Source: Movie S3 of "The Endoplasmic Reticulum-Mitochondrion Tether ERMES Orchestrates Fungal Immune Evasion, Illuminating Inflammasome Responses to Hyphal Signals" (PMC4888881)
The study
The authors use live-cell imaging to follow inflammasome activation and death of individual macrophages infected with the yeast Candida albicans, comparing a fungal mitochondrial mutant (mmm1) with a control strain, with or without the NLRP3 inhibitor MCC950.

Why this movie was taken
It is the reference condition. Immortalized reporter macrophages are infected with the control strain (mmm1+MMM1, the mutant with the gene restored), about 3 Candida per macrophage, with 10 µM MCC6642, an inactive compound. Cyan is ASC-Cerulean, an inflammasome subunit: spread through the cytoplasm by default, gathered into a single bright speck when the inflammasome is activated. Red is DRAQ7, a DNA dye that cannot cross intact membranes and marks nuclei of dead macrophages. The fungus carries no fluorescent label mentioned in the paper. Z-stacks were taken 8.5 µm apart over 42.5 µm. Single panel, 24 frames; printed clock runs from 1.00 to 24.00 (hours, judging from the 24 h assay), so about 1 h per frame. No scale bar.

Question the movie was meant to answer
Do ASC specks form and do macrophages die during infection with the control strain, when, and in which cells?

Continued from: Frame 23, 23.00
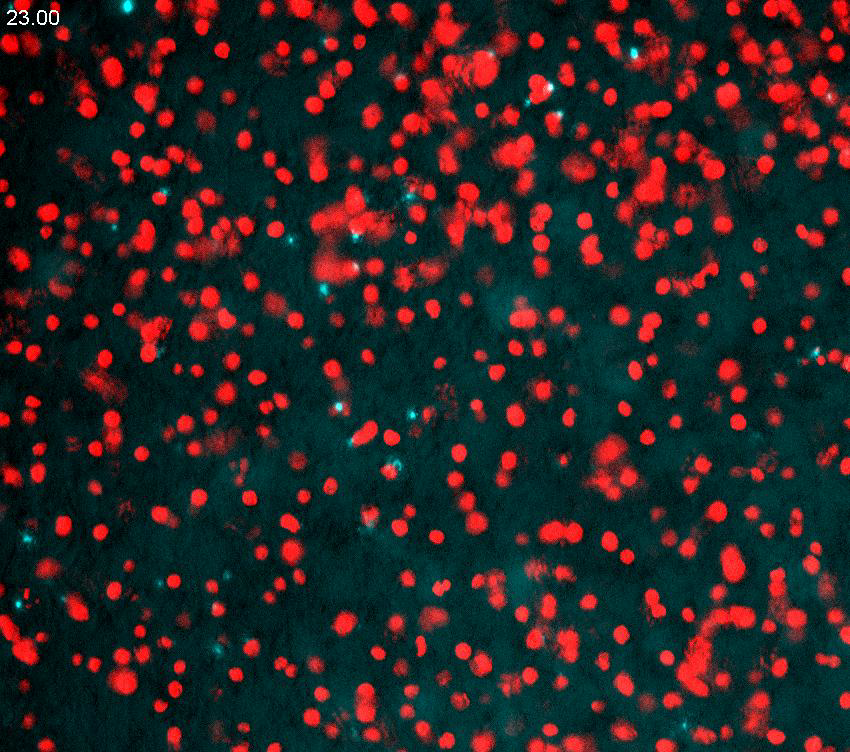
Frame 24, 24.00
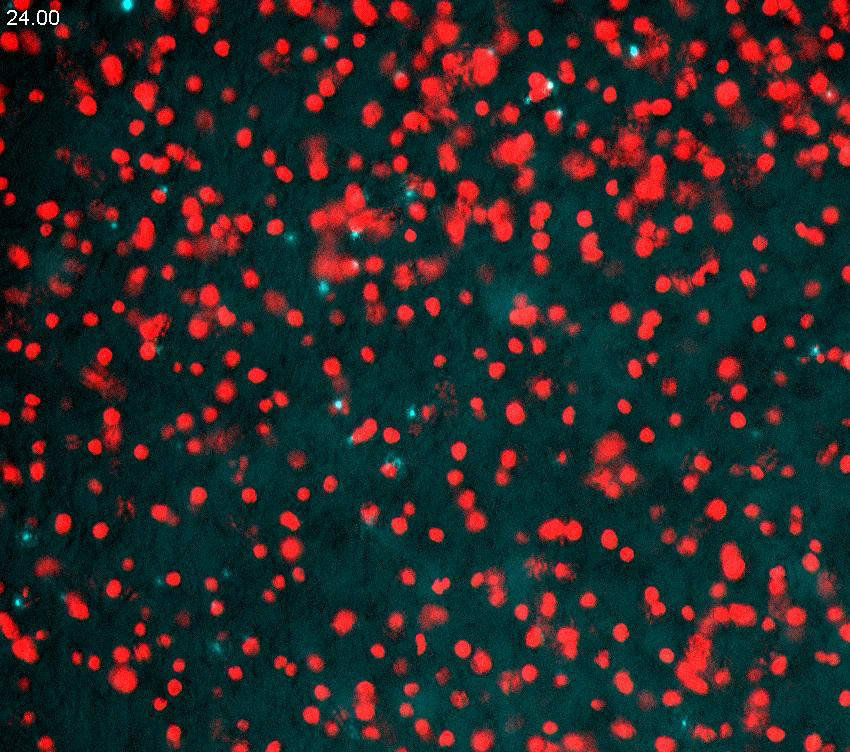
The macrophage layer stays on its plateau. Between hours 23 and 24 I see no clear new DRAQ7-positive nucleus or lasting ASC speck, and the existing ones barely move. The speck near the right edge is still there 13 hours after it became bright, as expected of a stable ASC polymer, with a small dead nucleus close against it. A faint ASC patch persists beside stained nuclei near the centre, probably protein retained by dead cells, while the general haze brightens a little further, probably released ASC or fungal and medium fluorescence.

Across the movie, ASC specks form mainly in the first ten hours, in a minority of cells, and in the best-followed macrophages they precede membrane failure by about one to two hours. Most later deaths, from about hour 11, leave no visible speck, consistent with a second, largely inflammasome-independent route. In the matching movie with the NLRP3 inhibitor MCC950, compact specks are nearly absent but a similar late wave of death still comes. This supports NLRP3 as the driver of the specks and not of most late deaths, with the limit of one field per condition.

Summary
Macrophages carry soluble ASC, which an activated inflammasome sensor gathers into a speck. From other work, caspase-1 then cuts gasdermin D, and the resulting pores can kill the cell. At hour 1 most macrophages hold ASC diffuse and exclude DRAQ7, with about three dozen already dead. By hour 4 roughly 100 nuclei are stained. Through hour 10 a minority assemble specks, with a late burst of about 20 new lasting specks at hour 10, and in the best-followed cells DRAQ7 enters one or two frames later. The unusually large macrophage shows this: diffuse ASC at hour 3, one oversized speck at hour 4, a stained nucleus by hour 5.

From hours 10 to 16 a broader wave of death crosses the layer, raising stained nuclei about 2.5-fold. From hour 11 diffuse ASC fades as nuclei stain, usually without a new visible speck, which suggests lysis that bypasses ASC assembly. Other work describes the same two stages, early pyroptosis and later damage linked to hyphae and glucose consumption, with faster killing after about 10–12 h in human macrophages [PMC6189146]; neither hyphae nor glucose is visible here. Death slows by hour 17 and plateaus by hours 20–24, probably because few intact cells remain. Many specks persist while a diffuse ASC-channel haze brightens between the dead cells, probably released ASC, though fungal or medium fluorescence could contribute.

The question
Mostly answered for whether and when. Specks do form and most of the layer appears to die. Timing is clear to about an hour: most new specks appear by hour 10, while death climbs until about hour 17, most steeply at hours 10–16. Hours 3–5 (large macrophage), 5–6, 6–8 and 8–10 show specks before DRAQ7 in individual cells; at hours 11–16 new deaths lie near specks no more often than chance.

Companion movies help with cause. With the same strain plus MCC950, compact specks are nearly absent (no more than about 4 per frame, against roughly 40–65 here over hours 2–10), yet a similar wave raises stained nuclei from about 100 at hour 10 to about 400 at hour 16. Specks therefore probably need NLRP3, and most late deaths probably do not. With the mmm1 mutant and MCC6642, stained nuclei stay near 20–35 from hours 2 to 13, so plating loss alone does not explain the early deaths here. These are single fields, and no uninfected movie is available.

"In which cells" is unresolved, because the fungus is unlabelled and infected cells cannot be told from bystanders. Hourly sampling, z-spacing and crowded nuclei could hide specks.

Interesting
1. DRAQ7 entry and ASC loss need not look simultaneous, but neighbours can mimic a delay. On the lower left a nucleus stains from hours 12–13 while the ASC pool beside it lasts to hour 16 and falls abruptly by hour 17; fainter DRAQ7 staining then appears where the pool was at hour 18. Two cells dying in turn now seem likelier than one slowly leaking cell. Moderately sure. Test: a membrane marker, dyes of graded size, and sampling every few minutes.

2. Dead nuclei form a ring at hours 4–6 that loosens by hours 10–12. It could be macrophages around a fungal clump, or one multinucleated cell. Low confidence. Test: labelled *Candida* plus a membrane marker, with finer z-sampling.

3. The speck near the right edge is faint at hour 10, bright from hour 11 and still present at hour 24. A nucleus about one cell width away stains by hour 14, and a small stained nucleus lies against the speck by hours 19–20, so its cell may have died several hours after activation, unlike the one-to-two-hour cases. Its persistence is fairly certain; its host cell is not. Test: a membrane marker, a caspase-1 activity probe, and unlabelled macrophages added later to look for speck uptake.

